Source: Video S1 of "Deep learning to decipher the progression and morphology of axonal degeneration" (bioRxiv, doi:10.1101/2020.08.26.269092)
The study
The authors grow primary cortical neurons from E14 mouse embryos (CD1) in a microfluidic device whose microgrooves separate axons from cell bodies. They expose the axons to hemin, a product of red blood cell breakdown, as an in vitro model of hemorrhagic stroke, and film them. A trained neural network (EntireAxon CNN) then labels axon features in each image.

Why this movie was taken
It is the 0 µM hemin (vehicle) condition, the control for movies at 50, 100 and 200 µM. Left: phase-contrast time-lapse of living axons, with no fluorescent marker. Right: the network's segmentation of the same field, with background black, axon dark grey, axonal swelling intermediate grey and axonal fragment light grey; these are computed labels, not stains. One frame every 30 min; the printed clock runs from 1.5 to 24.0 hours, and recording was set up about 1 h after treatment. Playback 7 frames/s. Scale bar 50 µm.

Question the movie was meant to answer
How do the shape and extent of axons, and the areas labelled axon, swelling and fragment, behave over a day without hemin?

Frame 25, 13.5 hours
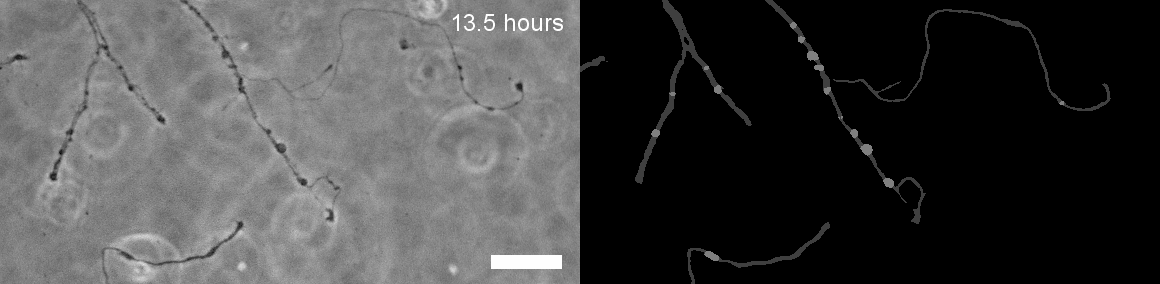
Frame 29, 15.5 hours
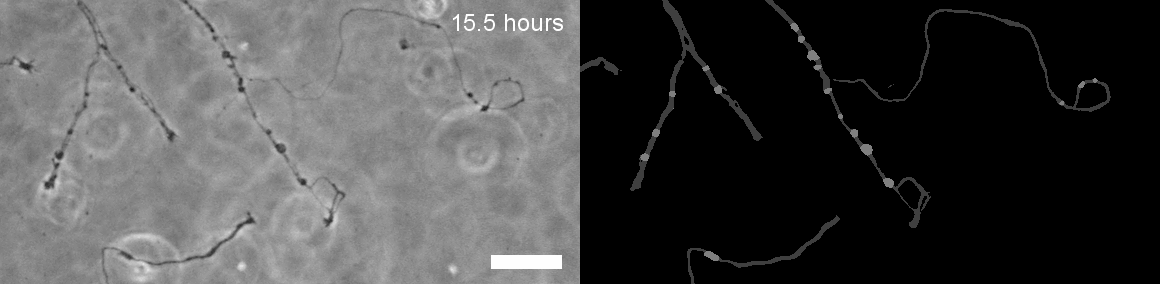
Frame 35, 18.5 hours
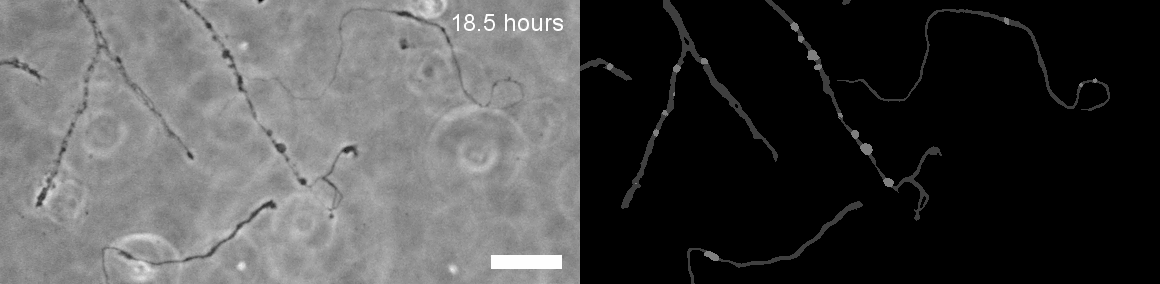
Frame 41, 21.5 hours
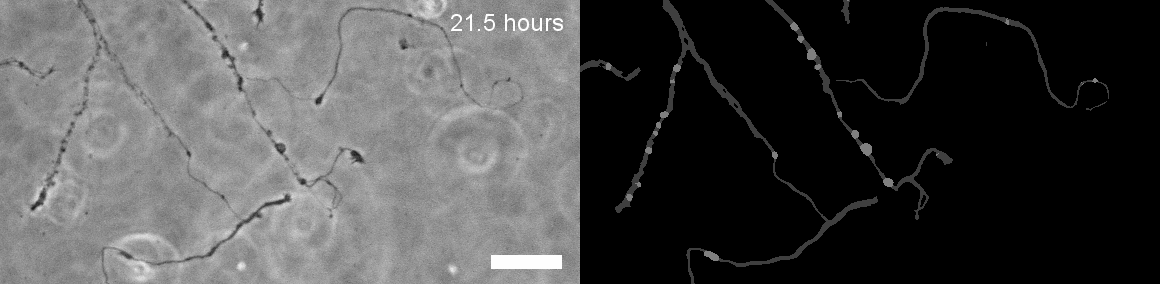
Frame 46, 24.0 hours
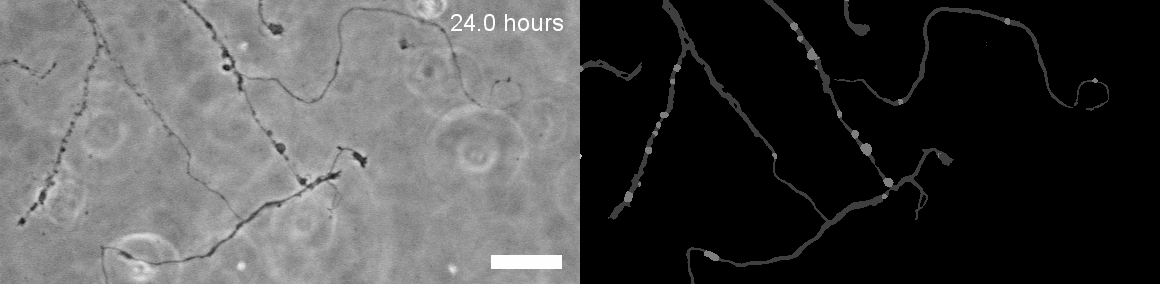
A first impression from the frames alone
A growth cone apparently turns back and follows its own axon to the parent shaft. The collateral's tip curls onto its own shaft by 15.5 h. A dark body then travels the whole collateral backward and sits beside the main shaft, near the collateral's origin, at 24 h. The shaft is thicker behind the body and stays thin ahead of it, and the pace resembles growth cones in this field rather than fast transport. Self-fasciculation is an inference. A retracting tip or a slow retrograde bolus could also move this way, and the loop's fading leaves retraction open. If it is growth, self-contact does not repel this axon, and the network, which labels both strands as one, misses hundreds of micrometres of growth.

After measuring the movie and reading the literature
A growing axon turns back along itself
In one untreated mouse cortical culture, one growing axon branch curled round, touched its own shaft and then grew back about 240 µm along itself to where it began, leaving what appears to be a second strand beside the first.

What this cannot show comes first. Two membranes, or reversed microtubules, are the deciding tests and need markers the movie lacks. Direct resolution of two strands succeeded in only 1 of 30 bins. There is one event.

A thin collateral in the vehicle control elongates for about 12 h and its tip curls into a ring. At 15.0 h the growth cone hangs free inside the ring; at 15.5 h a thin strand joins that place to the collateral's own shaft, where a dark body now sits. An older swelling is visible at the same time as the body, so the body is best read as the growth cone, although the two cannot be told apart an hour later.

Over 8 h the body travels back along the collateral, 242 µm to frame 45, at a mean of 30 µm/h against 21 µm/h outward, unevenly. In the last frame it lies across the main shaft.

The wake separates growth from sliding. The shaft is darker after passage at 18 of 18 positions and 29 of 30 bins in a finer rerun, non-overlapping in 18 of 30. The return added about what the first passage did (+51 against +60), whereas a smaller, slower swelling moving back left no thicker wake. The ridge centre shifts by a median 0.81 px, nine times split-half noise. The ring loses about half its depth, more than older stretches of shaft do, and a partial break is not excluded; but both arms are still visible at 24 h and the path gained 3.4 times what the ring lost. Retraction alone cannot supply that.

So seen: a returning growth-cone-like body and a lasting wake of about one strand. Inferred: a second membrane and adhesion to self. Untested: any molecule.

The five hemin movies opened show no such event in sampled frames, but their axons are dying. Another closing of branches in this field, at the main axon's tip, led to no long following. The paper prints the sequence in Fig. 4A without remark; Figs 5, 6 and 8 and the supplement do not mention it. The network labels a thicker axon, not a second length.

Growth cones following other axons are established and neurons can innervate themselves, while protocadherin recognition predicts repulsion between sister neurites. What remains new is one cortical growth cone following its own shaft backward for about 240 µm; ten searches found no equal, with older literature out of reach.

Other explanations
1. Swelling or bolus inside one tube (about 5%). For: swellings do move backward here, and one merged visually with the body. Against: the control bolus is slower and leaves no wake; this body leaves one and runs off-axis. The control bolus is small, so the comparison is not matched. 2. Retraction (about 2%). For: the loop fades. Against: both arms are visible at frame 46, and wake gain exceeds loop loss 3.4-fold; in the paper's retraction pattern the part near the growth cone disintegrates. 3. Growth-cone-like actin wave (about 2%). Against: described from soma to tip, opposite to this, and the thickening lasts for hours. 4. Another axon entering unseen (about 1%). Against: none visible near the loop and the old tip goes as the body appears; the 30 min gap leaves a small chance. 5. Focus or lighting: global changes are slow and cannot make a front moving along a curved path.

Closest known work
Nearest opened: PMC5478281 (passages), which states the general view that a growth cone latches on to a neighbouring axon's shaft and moves along it. Same: following a shaft. Different: other axons, olfactory explants, and its own topic is shaft zippering. Left as new: the shaft is the growth cone's own, followed backward for about 240 µm, in 1 axon. PMC7811963 (opened, passages): protocadherin self-recognition leads to repulsion between sister neurites; predicts the opposite. PMC3639172 (opened, passages): neurons on micro-islands form synapses on themselves; self-contact tolerated, but no filmed growth cone. PMC5372798 (opened, passages): actin waves, a rival. PMC2959082, PMC3421437, PMC5855093: search entries only, not opened. Ten searches found no filmed equal; older culture papers are outside reach, so absence is weak.

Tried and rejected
Half-maximum width was uninformative. Direct two-strand resolution: 1 of 30 bins, so rejected as proof. Global peak tracking failed in frames 20-28, when the tip was off the path. A first mask measure used the wrong panel offset, redone at 586 px. 'The network misses hundreds of micrometres' is only partly right: path mask width rises 2.8 to 4.2 px and area 790 to 1159 px, so it records a thicker axon, not a second length. Thinning as a full excuse for the loop's fading rejected: over 10-12 frames the wake near the loop falls 106 to 84 and an older stretch 70 to 62, less than the loop's near halving. Generality rejected: n = 1.

